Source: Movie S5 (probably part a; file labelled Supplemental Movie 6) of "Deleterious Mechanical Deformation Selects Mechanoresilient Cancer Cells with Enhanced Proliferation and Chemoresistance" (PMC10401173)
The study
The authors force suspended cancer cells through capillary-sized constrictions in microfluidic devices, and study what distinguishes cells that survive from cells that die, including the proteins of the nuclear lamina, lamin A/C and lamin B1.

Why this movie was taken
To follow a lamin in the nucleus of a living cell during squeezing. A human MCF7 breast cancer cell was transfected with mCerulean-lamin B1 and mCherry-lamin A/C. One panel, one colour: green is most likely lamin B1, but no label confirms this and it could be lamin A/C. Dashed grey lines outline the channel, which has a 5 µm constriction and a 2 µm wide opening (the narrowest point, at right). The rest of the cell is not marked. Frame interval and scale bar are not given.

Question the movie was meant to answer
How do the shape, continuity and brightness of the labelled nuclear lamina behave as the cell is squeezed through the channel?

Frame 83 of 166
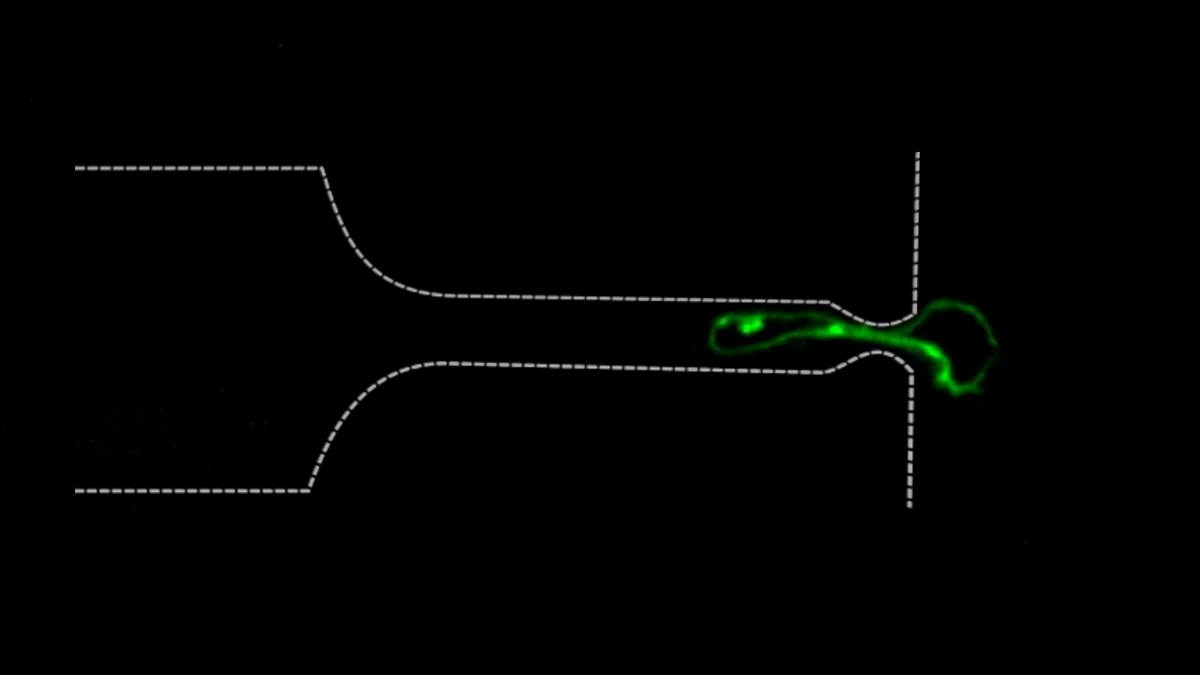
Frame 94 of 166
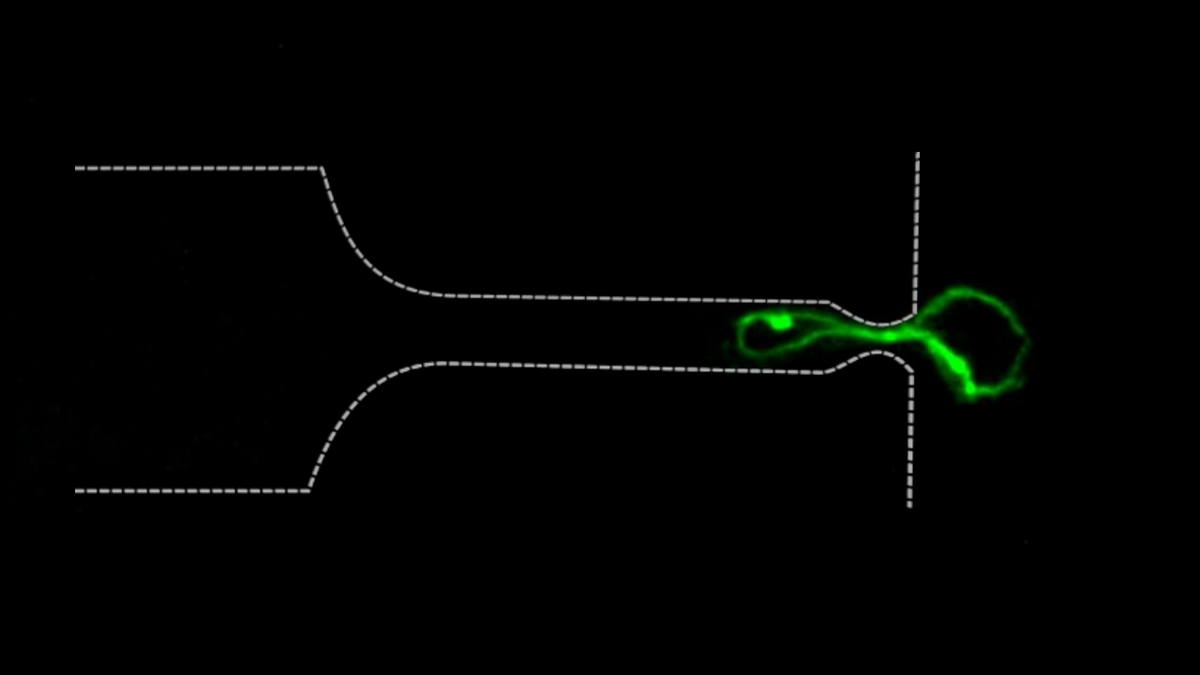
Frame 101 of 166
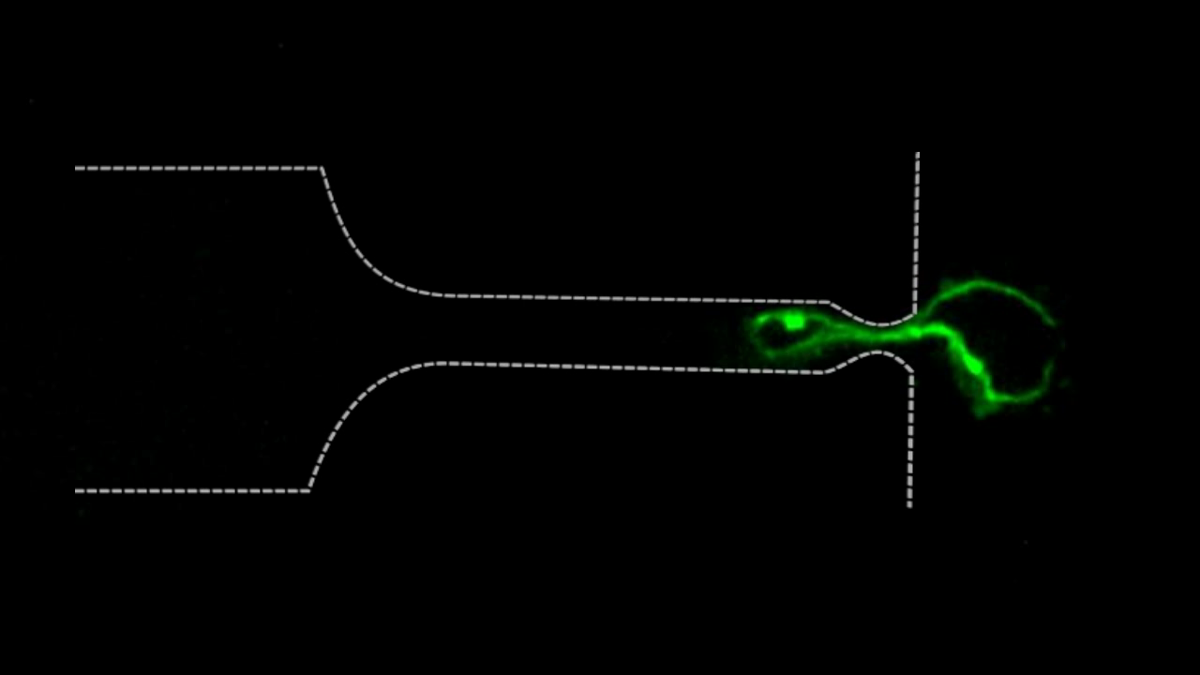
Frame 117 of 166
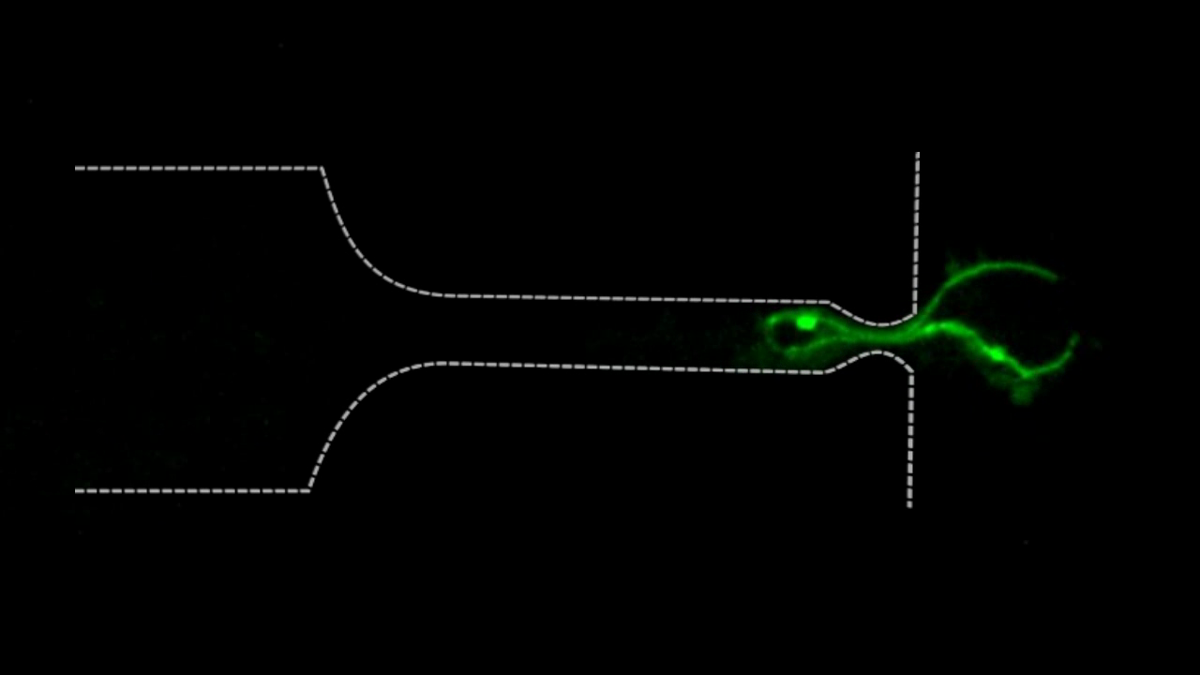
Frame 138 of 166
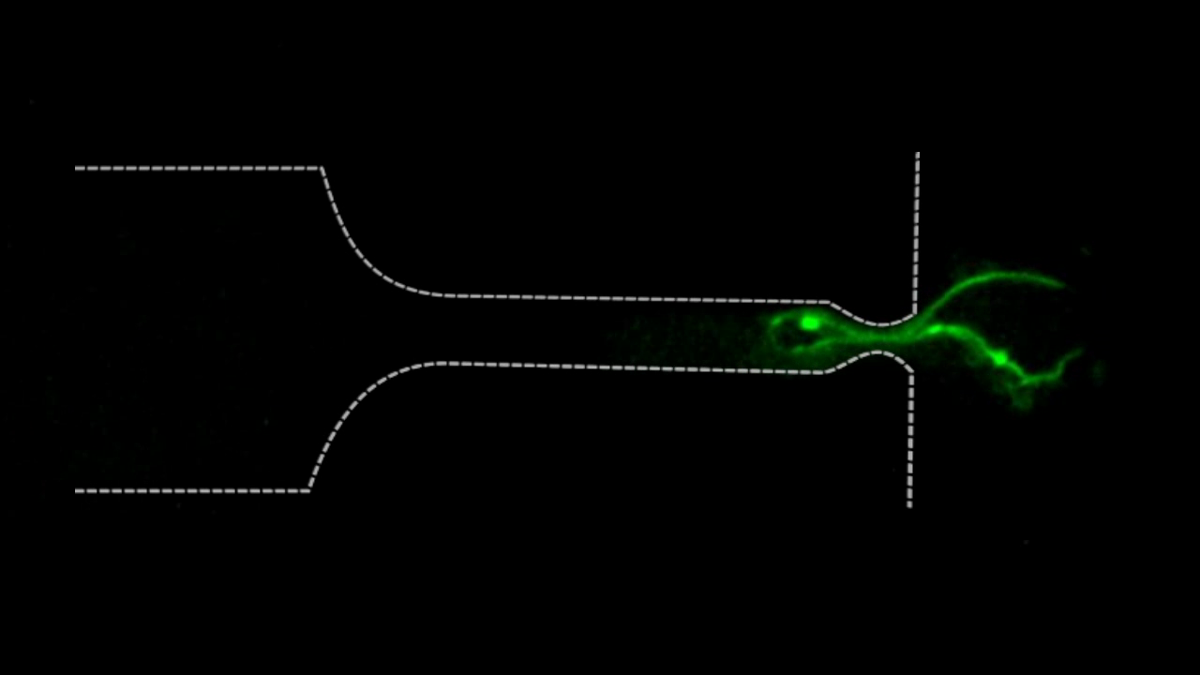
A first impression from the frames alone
The lamina parts at the leading cap of the re-expanding lobe, not in the pinched neck. The lobe rim is a faint closed loop at frames 94-95. By 100-101 it has a gap at its leading pole that widens and never closes, while the flanks stay sharp and the compressed neck stays continuous. This suggests that failure comes when the shell re-expands after the squeeze: contents forced forward raise tension in an unconfined, curved, lamin-poor cap. The alternative is that a very thin or tilted cap fell below detection. The free edges later move and bend like separate arms, which favours real parting.

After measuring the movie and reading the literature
Squeezed nucleus opens at its thinned front tip
In one cancer cell filmed in two colours, the protein shell around the nucleus faded and opened at the front of the part already pushed through a 2 µm opening, while the pinched part behind stayed visibly continuous; why it opened there is untested.

The nuclear lamina is the protein mesh under the nuclear envelope. Here one nucleus is pushed along a 5 µm channel and through a 2 µm opening, and its front swells into a free lobe. The first reader saw the lamina part at the leading cap of that lobe, not in the pinched neck, and blamed re-expansion.

What is untested comes first. There is no membrane, DNA or leak marker for this cell, no z-stack and no second exit shape. The one other labelled nucleus that ruptures fails at its front tip before reaching the opening (by eye; a check, the paper's arrow). So tip failure holds in 2 of 2 cells, but failure in a re-expanding lobe in only 1 of 2.

The place and time are well seen. The cap falls from 22 units at frame 95 to 1 at frame 101, while the flank stays at 85-109. The gap edges separate from 10 px at frame 96 to about 64 px and do not rejoin, and later swing as free arms. The neck dims but shows no break; its overlapping walls could hide a hole. Movie 7 proves to be the lamin A/C channel of the same cell and opens at the same place, which with Figure S4f identifies green as lamin B1.

Several measurements complicate the story. The loss is gradual: a fading cap moves forward until about frame 104. The cap was already only a tenth to a fifth of the flank at frames 75-85, so faint that my gap detector reported missing rim there too. It looked most closed at frames 86-95 because all green brightened for an unknown reason. The lobe front did not jump at parting, but slowed afterwards. When the cap first thinned is unresolved: in-channel values are mixed, and the ratio fell while the lobe was emerging.

I infer that the lamin-poor front pole was stretched open as the lobe inflated; prior cell death cannot be excluded.

The paper says lamin B1 ruptured 'in a 2 µm constriction', but its Figure S4f arrows already point at this cap. What it leaves unsaid is that the cap lies beyond the opening. Pfeifer and colleagues had found lamin B dilution at the leading tip of aspirated nuclei, associated with rupture. What remains is one nucleus whose tip opens after emerging, followed in two lamins. My search was limited, and Denais 2016 was not readable.

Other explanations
(a) Cap only tilted, out of plane or below detection. For: single plane; dim cap moves on to about frame 104; weak red haze to the same front until about frame 109, near codec steps; the cap was already near threshold at frames 75-85. Against: both channels lose it, flanks stay sharp, edges swing as free arms, nothing returns by frame 166. About 12%.
(b) Bleaching or display. Red bleaches strongly (1037 to 112), but green does not fall while the cap is lost, and the loss is local. Below 3%.
(c) The cell had already burst and flow tore a dead nucleus. For: unexplained green rise from frame 86 and fading of red particles behind the nucleus around frames 90-92, both before the gap. Against: no evidence beyond this; no membrane or death marker exists to test it. About 20%; compatible with tip thinning.
(d) First hole in the neck, hidden by overlapping walls. No break is seen; cannot be excluded. About 10%.

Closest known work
Nearest: PMC8928808 (Pfeifer 2022; passages read). Nuclei pulled into micropipettes dilute lamin B instantly at the leading tip in proportion to extension rate, lamin A only above a critical rate; fast extension and high curvature are associated with rupture. Same: leading pole, lamin B loss, forced entry, rupture. Left as new: in one nucleus, the tip opens after it has emerged into open space, followed frame by frame in both lamins.
PMC11208511 (Perea Paizal 2024; passages read): rupture of flow-driven breast cells in 5 µm constrictions, with NLS-GFP; no position of a lamina gap in the passages read.
PMC4833568 (Denais 2016): tried, not in the open collection.
PMC12669966 and PMC4796365: abstracts in search results only.

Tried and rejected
A first lobe-circle fit used the wrong image rows and diverged; a check sampled the same wrong rows, and another attempt failed. None is used. In-channel cap values sample both walls and are too mixed to time when the tip first thinned, so the claim that it thinned before exit was withdrawn. Angles after frame 103 in a check suffer from jumps of the estimated centre; a check (fixed origin) gives the gap width, though its edge finding slips at frames 122 and 126 (chords 84-85 px). A claim that lamin A holds the lobe closed until frame 117 was dropped: the haze is 1-3 grey levels and blocky. The tip failure in the second cell was judged by eye and from the paper's arrow, not measured. The green-only rise at frames 86-95 is in the file; cause unknown.

